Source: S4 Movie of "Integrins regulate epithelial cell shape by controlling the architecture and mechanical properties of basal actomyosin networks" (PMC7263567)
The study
The authors make mosaic fly egg chambers in which some follicle cells lack the βPS integrin subunit (null allele mys XG43), and use live imaging and laser ablation to study the actin and myosin networks on the basal side of these cells, which faces the basement membrane.

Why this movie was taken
To follow myosin at the level of the basal stress fibers in a live, cultured stage 10 (S10) egg chamber. Sqh-mCherry (red) is the tagged myosin regulatory light chain. Resille-GFP (green) outlines the membranes of all cells. A second GFP marks control cells: cells filled with GFP are controls, cells without this GFP are mys mutant, though their outlines are still green. Top panel: merge; bottom panel: Sqh-mCherry alone in grey. The methods give z-stacks every 30 s for up to 1 h for live imaging in general; no clock or scale bar is visible in the frames supplied, and the last frame is black apart from labels.

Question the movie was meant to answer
How does basal myosin signal behave over time in control cells and in cells lacking integrin?

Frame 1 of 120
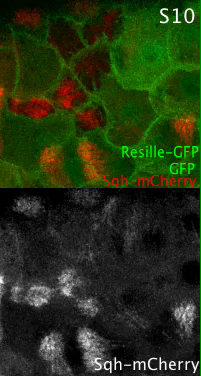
The follicle cells form a one-cell-thick sheet around the germline, and their basal sides lie on the basement membrane. Just inside that surface, each cell assembles parallel actin bundles across the egg chamber's long axis. βPS integrin links these stress fibers to the matrix, and non-muscle myosin II pulls on them. In wild-type stage 9–10 chambers, other work shows basal myosin rising and falling over several minutes under Rho–Rok control, out of step between neighbours, which helps restrict widening as the egg elongates. The mosaic asks whether these cycles still occur, and with what strength and duration, when the matrix link is missing.

At this instant the cells are in very different contractile states. Sqh-mCherry is concentrated in dense, partly striated basal patches in a few GFP-filled controls, while other controls hold only faint fibers or diffuse myosin, as expected if they were caught at different phases. Several GFP-negative mutant cells, clustered between controls, also carry strong myosin, and others show much less, so integrin is not strictly required for myosin to accumulate basally. Many mutant cells expose a small basal area, perhaps because they contract against weak anchorage. One frame cannot separate pulsing from stable accumulation, and uneven focus across the curved epithelium may dim some cells.

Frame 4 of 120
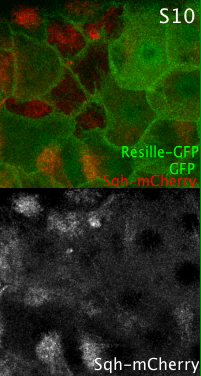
Basal myosin is turning over, not sitting in stable deposits, and it does so in both genotypes. Among the mutant cells, the central one loses most of its dense Sqh-mCherry within the first two intervals, and its two neighbours lose theirs more gradually. Meanwhile, a mutant cell nearer the upper edge builds a compact focus, and the cell beside it fills with a broad meshwork, mostly in the last step. A control on the right also fades, while one lower control stays loaded and its neighbour weakens. Gains and losses side by side argue against bleaching or a uniform focus shift.

So myosin can still be recruited and released basally without βPS, out of step between neighbours. Rok-driven phosphorylation and minifilament assembly, then dephosphorylation, probably underlie this. The central mutant cell's basal outline widens as myosin leaves, suggesting that its small area was partly active contraction. Too little time has passed to compare cycle length or strength between genotypes.

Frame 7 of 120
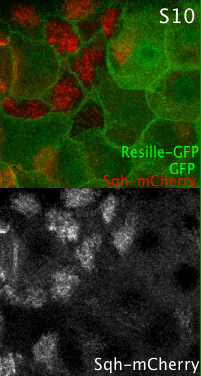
Basal myosin is reassembling in much of the mutant clone, so cells without βPS can load myosin again soon after losing it. The mutant cell that had started filling with meshwork strengthens first. The depleted cell beside it follows, then the next one inward, mostly in the last step. The top-edge and elongated upper mutant cells also fill. Meanwhile, the compact focus disperses and the lowest central mutant cell keeps fading. This staggered order might reflect mechanical coupling between neighbours, but chance phasing is equally possible.

Controls cycle too: one beside the clone turns faint parallel fibers into a dense patch, while a lower control loses nearly all of its patch.

The strongest mutant meshwork gathers into coarse clumps, and its cell's basal outline narrows slightly. Probably, minifilaments are pulling together an actin network poorly held by the matrix. The basal force-generating cycle therefore appears able to restart without integrin, but its period and amplitude still cannot be compared between genotypes.

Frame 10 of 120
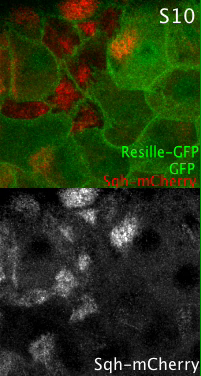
Myosin in several mutant cells has moved from assembly into condensation and release. In the cell that had gathered coarse clumps, Sqh-mCherry withdraws toward one side and then fades, while the basal outline stays broad. In its inner neighbour, a spread meshwork shrinks into a compact focus that then dims. The network is probably pulling in on itself, with too few matrix links to resist, although uneven disassembly could look similar.

Other mutant cells are at different phases. The elongated upper cell empties while the small cell next to it fills, and the lowest central cell, previously fading, reloads. Having gone from loaded to depleted and back, that cell supports repeated cycling without βPS; if frames are 30 s apart, this took roughly four to five minutes.

The control beside the clone keeps building a dense, broad patch instead of a small focus. This contrast hints that integrin keeps the contractile network spread, but one control still in its rising phase is not a fair comparison.

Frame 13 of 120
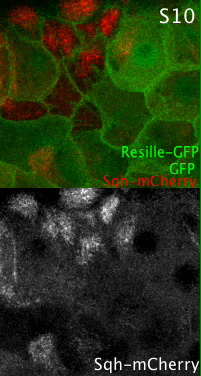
Myosin cycles quickly in the mutant clone, with an upper group of cells loading as a lower group releases. The inner neighbour's compact focus is nearly gone one frame later, then a broader patch forms offset from the old site and spreads. This looks like fresh recruitment rather than the old cluster re-expanding. The cell that had held coarse clumps refills mostly in the last step, and the elongated upper cell reloads over the last two. At 30 s per frame, myosin can return within about a minute, probably through a renewed burst of Rho–Rok activity.

Meanwhile, the central and lowest mutant cells empty, and the central cell's basal outline widens again, supporting active contraction as the cause of its earlier narrowing. Its myosin shrinks to a small spot while fading, whereas the lowest cell dims more in place, so terminal condensation is not universal without βPS.

The control beside the clone now releases too, but its patch dims while staying broad. That modestly favours integrin keeping the network spread. The top-edge mutant cell and a lower control stay loaded, so phase durations vary in both genotypes.

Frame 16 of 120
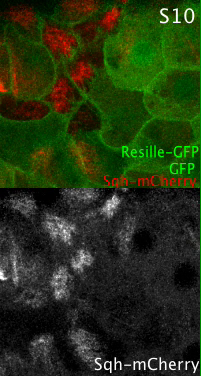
Condensation recurs in the inner mutant cell: its newly spread meshwork gathers over about three intervals into a dense cluster away from the neighbouring control, leaving the vacated part of its basal area still enclosed by membrane. The network is thus shrinking more than the cell. Having done this in two successive cycles, it probably contracts against too few matrix links to stay spread, though local disassembly could contribute.

The central mutant cell reloads, mostly over the last two intervals. Its myosin first appears as a faint patch and then strengthens in place, which favours local recruitment over an existing cluster sliding in. The mutant cell with coarse clumps peaks and begins to dim, the top-edge cell loses about half of its signal, the elongated upper cell still holds its dense patch, and the lowest central cell stays largely depleted, so phases remain staggered.

A lower control meanwhile goes from nearly empty to a broad, fibrous patch, and the control beside the clone keeps fading without collapsing to a focus. Integrin therefore seems to shape the contracting network more than permit myosin loading.

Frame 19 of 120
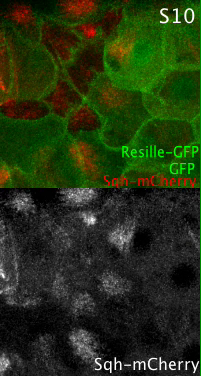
Three adjoining mutant cells finish their contractions, and their basal surfaces relax as myosin leaves. The inner cell's cluster tightens to a small focus before vanishing, ending the second cycle in which it condensed this way. The cell with coarse clumps gathers myosin toward one edge, then loses it as a narrowing band, while the central cell's patch briefly hollows, becomes one-sided and fades. The inner cell's outline widens again, supporting reversible contraction. Probably Rok activity falls and minifilaments disassemble, although the loss is not spatially uniform.

Elsewhere, the lowest central mutant cell reloads across its basal area, and the small upper one builds a tight focus as its elongated neighbour empties.

The control beside the clone resumes loading, and the control next to the central mutant cells builds a limited central patch within two intervals. Controls therefore need not span their basal area, which tempers the earlier "broad versus focus" contrast. The control beside the clone shows its nucleus even while its patch reloads, so a visible nucleus does not mean that the section misses the stress fibers. The low myosin in controls farther right, which also show nuclei, may simply be rest.

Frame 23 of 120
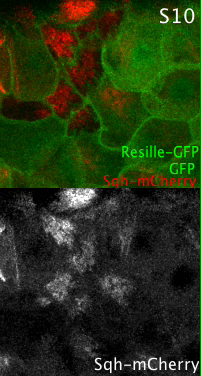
The three adjoining mutant cells that had just relaxed load myosin again, starting a third cycle in the cell with coarse clumps. Its earlier refills began near frames 4 and 13 and this one near 21, so at 30 s per frame it cycles roughly every four minutes. The central mutant cell follows about one interval later, and the inner cell only in the last step. This short stagger could reflect mechanical coupling or simply similar periods. Each patch appears where myosin was nearly absent and strengthens in place, which again favours local recruitment, probably by renewed Rok activity.

Elsewhere, the small upper mutant cell's focus disperses and the lowest central cell weakens, while the top-edge cell stays heavily loaded and brightens.

Of the controls, the one beside the clone releases myosin, leaving a few parallel fibers, while the mutant patches look mottled. Integrin may help align the network. The control next to the central mutant cells widens its patch, then holds it, so its limited patch at frame 19 was partly an early loading phase.

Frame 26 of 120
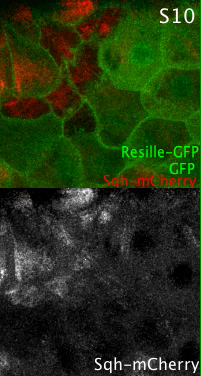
The three adjoining mutant cells complete another short contraction, again staggered. The cell with coarse clumps releases first: its meshwork draws into a narrow band along the side facing the inner cell, then fades while its basal area stays open, repeating its earlier one-sided retreat. The inner cell peaks later and loses most of its myosin in the last step, so its pulse lasts under about two minutes at 30 s per frame. It leaves a weak, spread remnant instead of a tight focus, so its terminal condensation is not fixed. The central cell's myosin becomes one-sided, then dims. Probably falling Rok activity disassembles minifilaments while weak anchorage lets the network slip.

The elongated mutant cell farther out in the clone loads as these release, and small upper mutant cells form compact foci, so focus loss alone is unlikely.

The control next to the central cells empties in place, while the control on the clone's other side reloads along a lateral edge and spreads across its basal area, keeping some fibrous order.

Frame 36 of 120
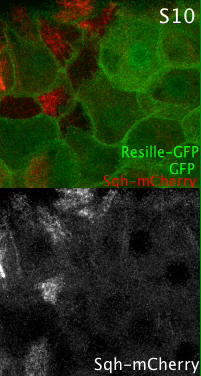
The mutant clone runs through another complete pulse, and two of its cells begin the next one. The cell with coarse clumps reloads by frame 29, draws its myosin toward the side facing the inner cell, nearly empties by 34 and is refilling at 36. With earlier onsets near 4, 13 and 21, its period stays close to 3.5–4.5 minutes at 30 s per frame, so a Rho–Rok-type oscillator probably keeps time without βPS. The central cell peaks near 30, dims by 33 and returns as a dense patch, while the inner cell loads over 30–32 and empties by 35–36 with only slight gathering. Tight condensation is thus variable, even in a poorly anchored network.

The elongated outer cell empties, refills, then ends as a focus beside the central cell just before that cell loads; coupling is possible but unproven.

Meanwhile, the control beside the clone dims in place and rests until 36, and a lower control holds a broad patch from about 31. The first control's last two peaks were about five minutes apart, so control timing varies within one cell. The top-edge mutant cell pulses too: it is half empty at 27–28, full by 33 and half empty again by 36.

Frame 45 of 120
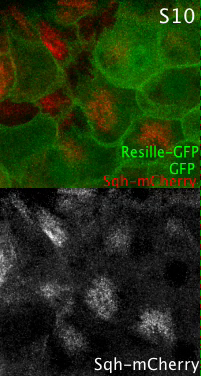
Control cells on the far side of the clone now contract after a long rest, while mutant cells keep cycling quickly. The control next to the central mutant cells, two lower ones and the one above start loading between about frames 41 and 45, as another lower control empties after holding its patch for about five minutes. This staggered, opposing change argues against focus alone, so these controls' earlier low myosin was probably true rest. Their patches begin centrally and spread over much of the basal area.

In the clone, the cell with coarse clumps draws its myosin into a narrow band, empties by 41 and reloads by 45, keeping its roughly four-minute period. This band faces the neighbouring control, so its retreat has no fixed direction. The inner cell loads by 39, shrinks to a focus and fades by 42. The central cell disperses, reloads at 42 and weakens again. The lowest central cell stays almost empty and exposes less basal area as control membrane advances beside it. Integrin loss probably leaves the Rho–Rok oscillator running, perhaps with shorter rests, but controls vary too much to be sure.

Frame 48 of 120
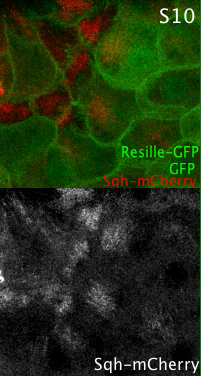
Myosin passes through the mutant clone in a staggered relay: the cell with coarse clumps releases as several neighbours load. Its patch narrows slightly at frame 46, then fades by 48, leaving a wider basal outline, again consistent with active contraction followed by relaxation. The inner cell, nearly empty at 45, gains a spread meshwork at 46–47 that draws into a narrower patch by 48. The small upper mutant cell beside the large control and the lowest central cell form compact patches, and the elongated outer cell becomes clumpy. The central cell loses its focus within one interval and is weakly refilling by 48. Renewed Rho–Rok activity probably drives loading, while sparse matrix links let the networks gather.

Among controls, the upper one strengthens as a lower one empties largely in place, only a few frames after loading. The control next to the central cells slowly weakens and shrinks but stays fibrous. Control pulses can therefore also be brief, and control patches can contract inward, so neither short duration nor shrinkage alone marks integrin loss.

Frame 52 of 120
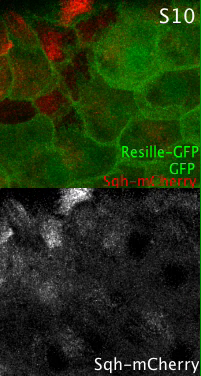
Most of the clone now finishes its contractions while one cell starts again. The small upper mutant cell and the inner cell end by condensation: myosin in the first draws from a patch to a small focus by frame 50 and is nearly gone by 52, and the inner cell's patch shrinks and clears by 50. The central cell runs almost a whole pulse, filling at 49, gathering into a dense cluster at 50–51 and dimming at 52. The elongated outer and lowest central cells empty. The cell with coarse clumps reloads abruptly from 51, beside its control neighbour, about seven or eight frames after its last rise. At 30 s per frame it therefore keeps its period of nearly four minutes, as expected if an internal Rho–Rok oscillator sets the pace.

The top-edge mutant cell keeps strengthening, so these losses are not uniform defocus or bleaching. The control next to the central cells fades largely in place, but the large upper control's patch shrinks before dimming. Inward condensation thus again occurs with integrin present, though it reaches tighter foci in mutant cells here.

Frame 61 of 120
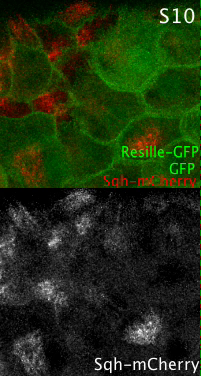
Mutant cells complete a short pulse and start another while two lower controls build and hold one contraction. The cell with coarse clumps empties by frame 55, starts refilling at 59 and draws into a focus by 61, so it again peaks about 3.5 minutes after its last peak at 30 s per frame. The small upper and central mutant cells load by 55, shrink to compact patches by 57, fade and reload by 61, about three minutes apart; the elongated outer cell follows in step. The inner cell fills only weakly. Several mutant cells are nearly in phase, resting around 58–59, which could reflect coupling, or similar periods that happen to align.

The lowest central cell now exposes less than half of its frame 1 basal area, with GFP-filled control cytoplasm where it had been. Controls probably spread over a neighbour that grips the matrix poorly.

The lower controls fill by 57 and remain broad and fibrous at 61, consistent with integrin resisting collapse and perhaps prolonging tension. The large upper control, however, rises and dims within about two minutes, so longer pulses are not universal. The top-edge mutant cell loses over half of its myosin without forming a focus.

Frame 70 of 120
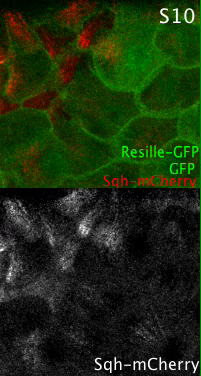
Mutant cells complete a full short cycle while two lower controls slowly end one long contraction. The central cell empties by frame 65, reloads by 67 and is only diffusely filled by 70; the lowest central cell fills and dims with a slight lag. The small upper cell and the cell with coarse clumps, low from about 64, are loaded again by 69. Six mutant cells thus peak within about 1.5 minutes of each other at 67–70, nearly as close together as around 61. Periods that are almost equal would keep them together for a few cycles without any shared clock, so coupling is not needed. At frame 70, myosin in the cell with coarse clumps thins to a band facing its control neighbour, and the small upper cell's patch gathers at one end, again fitting slippage of poorly anchored networks.

The lower controls fade largely in place, one from 63 and the other mainly after 67, about five minutes after filling at 30 s per frame. The first retains faint parallel fibers, consistent with integrin-anchored stress fibers outlasting the myosin pulse. The large upper control, however, loads an off-centre patch beside the clone, so asymmetry alone does not indicate integrin loss.

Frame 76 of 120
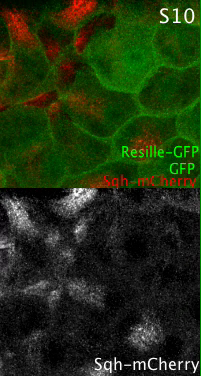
Mutant cells finish one short pulse and begin another, the inner and outer parts of the clone taking turns. The cell with coarse clumps, the inner cell and the small upper cell empty by about frame 73, just as the diffuse myosin of the central cell gathers against one edge and peaks. The first three then refill over 74–76, mostly as compact patches at one end, while the central cell fades and the lowest central cell briefly loads. New onsets come about three minutes after the last at 30 s per frame, suggesting rapid Rho–Rok reactivation. The top-edge mutant cell strengthens throughout, so bleaching or general defocus is unlikely.

Among controls, the lower one that had kept faint parallel fibers fills from 74 with a dense, fibrous patch over the same site, suggesting that integrin-anchored bundles persist through rest and are reloaded. The control next to the central cells loads off-centre, near the clone, and the large upper control's patch narrows before vanishing by 74, so asymmetry and shrinkage remain imperfect marks of integrin loss.

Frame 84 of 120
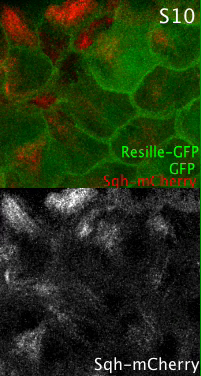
Neighbouring mutant cells alternate between contraction and rest, and control cells cover most of one of them. The small upper cell loses its compact patch between frames 77 and 79, while the cell with coarse clumps and the inner cell, fading since 76, refill at 80–81. They are nearly empty by 83, just as the small upper cell reloads at the end it used before. Its onsets are about four minutes apart at 30 s per frame, whereas the other pair's pulse lasts under two. Rho–Rok activation probably restarts in each cell separately; chance phasing could explain the alternation.

Almost none of the lowest central mutant cell's basal surface stays exposed. GFP-filled control cytoplasm, with a fibrous myosin patch at 82–84, occupies its place, probably because an integrin-bearing neighbour outcompetes it for matrix.

Controls also pulse. The large upper control and one beyond it load at 79–81, then weaken unevenly. The lower control's dense patch fades largely in place after 81, and the one next to the central cells empties to thin fibers, both consistent with integrin-held bundles outlasting myosin. Another lower control holds a broad, striated patch from 79.

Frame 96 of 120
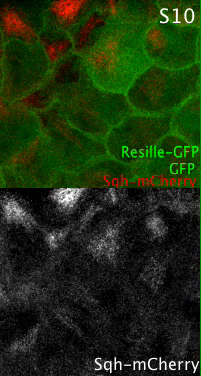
Small mutant cells run brief, repeated contractions while several controls hold myosin for longer. The cell with coarse clumps, now shrunken between the small upper cell and the heavily loaded outer cells, forms a compact focus at the same lower corner near frames 86, 92 and 96, dispersing between. These bursts are about two to three minutes apart at 30 s per frame, faster than its earlier four, so Rho–Rok activation restarts sooner as its basal area falls, perhaps because a smaller network loads and clears faster. The small upper cell's focus clears by 86–88, and myosin returns as an elongated strip at 90 and 96, so condensation into a focus is not obligatory. Yet the two outer mutant cells stay densely loaded throughout, so integrin loss does not by itself dictate short pulses.

Among controls, the large upper one empties, then reloads a broad patch from 92, and one beyond it peaks at 90–92 and weakens slowly. The lower control's broad patch lasts until about 92, then narrows along one side, roughly a seven-minute pulse. Thin parallel fibers persist in the control next to the central cells and in the one that has spread over the lowest central cell, consistent with integrin-held bundles outlasting strong myosin.

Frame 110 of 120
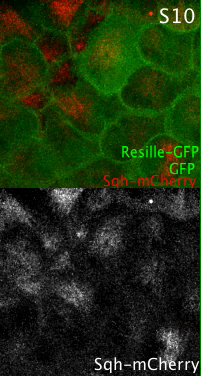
Mutant cells keep firing brief, staggered contractions while a neighbouring control builds a longer one. The central mutant cell gathers a patch into a tight focus by frame 103, loses it by 105 and reloads at 110. The inner cell condenses at 105, empties by 108 and refills by 110. The small upper cell forms a focus at its lower end at 101, near 106 and again at 110. Even the lowest central cell, reduced to a slit beneath its control neighbours, loads brightly at 104–106 and clears by 108, so it has lost basal area without losing its contractile cycle. These repeats are roughly 2.5–4.5 minutes apart at 30 s per frame, consistent with rapid Rho–Rok reactivation and weakly anchored networks drawing inward. The two outer mutant cells stay loaded, though somewhat weaker.

Among controls, the one next to the central cells loads a broad patch from 103, where thin fibers had persisted, and holds it through 110. This supports integrin-held bundles serving as a scaffold for renewed myosin recruitment. The large upper control, however, empties by 101 and reloads by 108 with a spread patch, so control rests can also be short. It last peaked about 5.5 minutes before, still slower than most mutant cells.

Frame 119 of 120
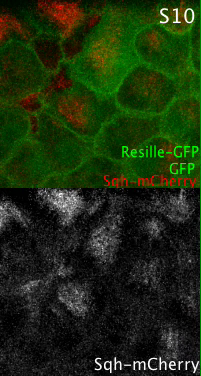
Mutant cells fire a final set of brief pulses, passing contraction from one to another. The small upper cell's focus tightens at frame 111, is gone by 113, re-forms at 116 and clears by 119, a repeat of about 2.5 minutes at 30 s per frame. The cell with coarse clumps condenses at 115, then empties by 119, and the slit-like lowest central cell pulses at 113–115. The inner cell does the reverse: its basal outline is broad while it rests at 113–115 and narrows as myosin returns at 117–119, again linking outline to active contraction. The top-edge mutant cell ends heavily loaded, so overall bleaching is minor.

Two controls also restart: the one next to the central cells fades by 115 and reloads a broad, fibrous patch by 119, and the large upper control dips at 113 and refills. Neither has peaked again less than about 5.5 minutes after its last peak, so both remain slower than the mutant cells. βPS is therefore dispensable for Rho–Rok-type cycling here; it more likely anchors and spreads the contracting network and lengthens its cycle. Pulse strengths overlap between genotypes.

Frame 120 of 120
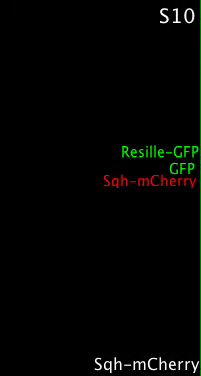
The final frame says nothing new about the epithelium: membrane, clone-marker and Sqh-mCherry signals all vanish together in one step, leaving only the labels. Myosin release would dim single cells over several frames and leave their Resille-GFP outlines, so this is a blank end frame, not relaxation or cell death.

The last real state, at frame 119, still had neighbouring cells in different contractile phases, with the top-edge mutant cell heavily loaded and several controls holding spread patches. Follicle cells here thus load and release basal myosin repeatedly with or without βPS. Mutant networks more often drew into tight foci, probably because they slip where integrin would anchor them to the matrix, and the small mutant cells restarted about every 3–4.5 minutes against 5–15 for controls, at 30 s per frame. GFP filled both oval cells beyond the large upper control, two to three times above the clone, so they count as controls. The large one is brighter still, probably because it carries two copies of the marker and the dimmer controls one.

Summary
Follicle cells pull on parallel basal actin bundles with myosin II, and βPS integrin ties these bundles to the basement membrane. Over about an hour (119 usable frames, assuming 30 s each), Sqh-mCherry repeatedly appeared and vanished basally in GFP-filled controls and in cells lacking GFP. At frame 1 neighbours were already in different contractile states, and by frame 16 (about 7.5 min) several mutant cells had emptied and reloaded. Six small mutant cells peaked about every 3–4.5 min, their networks often drawing into foci or bands. Five controls peaked about every 5–15 min, resting for long stretches and often holding broad, fibrous patches. Mutant basal areas narrowed as myosin loaded and widened about 30 s after it fell, so the contractions are probably active and reversible. The clone also lost basal area: by frames 77–85 control cells had covered almost all of the lowest central mutant cell. Rho–Rok signalling probably drives recruitment, and integrin probably keeps the network spread; neither was tested here. Frame 120 is blank.

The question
Basal myosin rises and falls repeatedly in both genotypes, so βPS is not required for myosin to accumulate or pulse. The small mutant cells cycle faster: typical peak intervals do not overlap between the six mutant and five control cells that could be followed, and pulses last roughly 1.5–2 min at half height against about 2–8 min. In other work wild-type cells cycle about every 6.6 min (PMC4759631), and β-integrin RNAi lowers basal myosin and shortens its cycle (PMC5399299). The period here agrees with that, but mutant peak brightness overlaps the controls', so weaker myosin is not evident. Basal myosin can oscillate through a Rok–myosin phosphatase circuit rather than cortical tension (PMC5865161), which would explain cycling without anchorage. Mutant networks more often condense into tight foci (frames 16–19, 49–52, 101–103), whereas control patches more often stay broad and fibrous (45, 76, 79–92), with exceptions in both. All the mutant cells belong to one clone in one egg chamber, and two outer GFP-negative cells pulse more slowly, so the difference needs replication.

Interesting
1. The four central mutant cells all expose less basal area late than at frame 1. The lowest one falls below a quarter of it, yet still pulses as a slit at 104–106 and 113–115, while a neighbouring control fills its former place with fibrous myosin. In another movie of this set, controls also advance over a mys clone, whereas a clone lacking only GFP shrinks far less, so better-anchored controls probably spread. I am fairly confident of the loss and moderately of the cause; tilt or drift could contribute. Segmenting basal and apical areas in z-stacks would test whether whole cells shrink.

2. Adjoining mutant cells sometimes load in sequence, together or in alternation (frames 21–23, 61–70, 76–84). The order is not fixed: the inner cell and the cell with coarse clumps begin nearly in step and later do not, and most pairs match no better than traces shifted at random in time. Similar private periods explain this more simply than coupling. Confidence in coupling is low; ablating one cell and watching its neighbours would test it.

3. The top-edge outer cell first pulses, with peaks near 11, 23, 33 and 52, then stays mostly loaded from about 71 to 102, beside cells that empty every few minutes. Its GFP is as low as the clone's, though the tissue curves away there. Position or tension may set contractile mode. Confidence is moderate for the behaviour and low for the cause; checking genotype in z-stacks and comparing clone edges with centres, using a Rho sensor, would help.

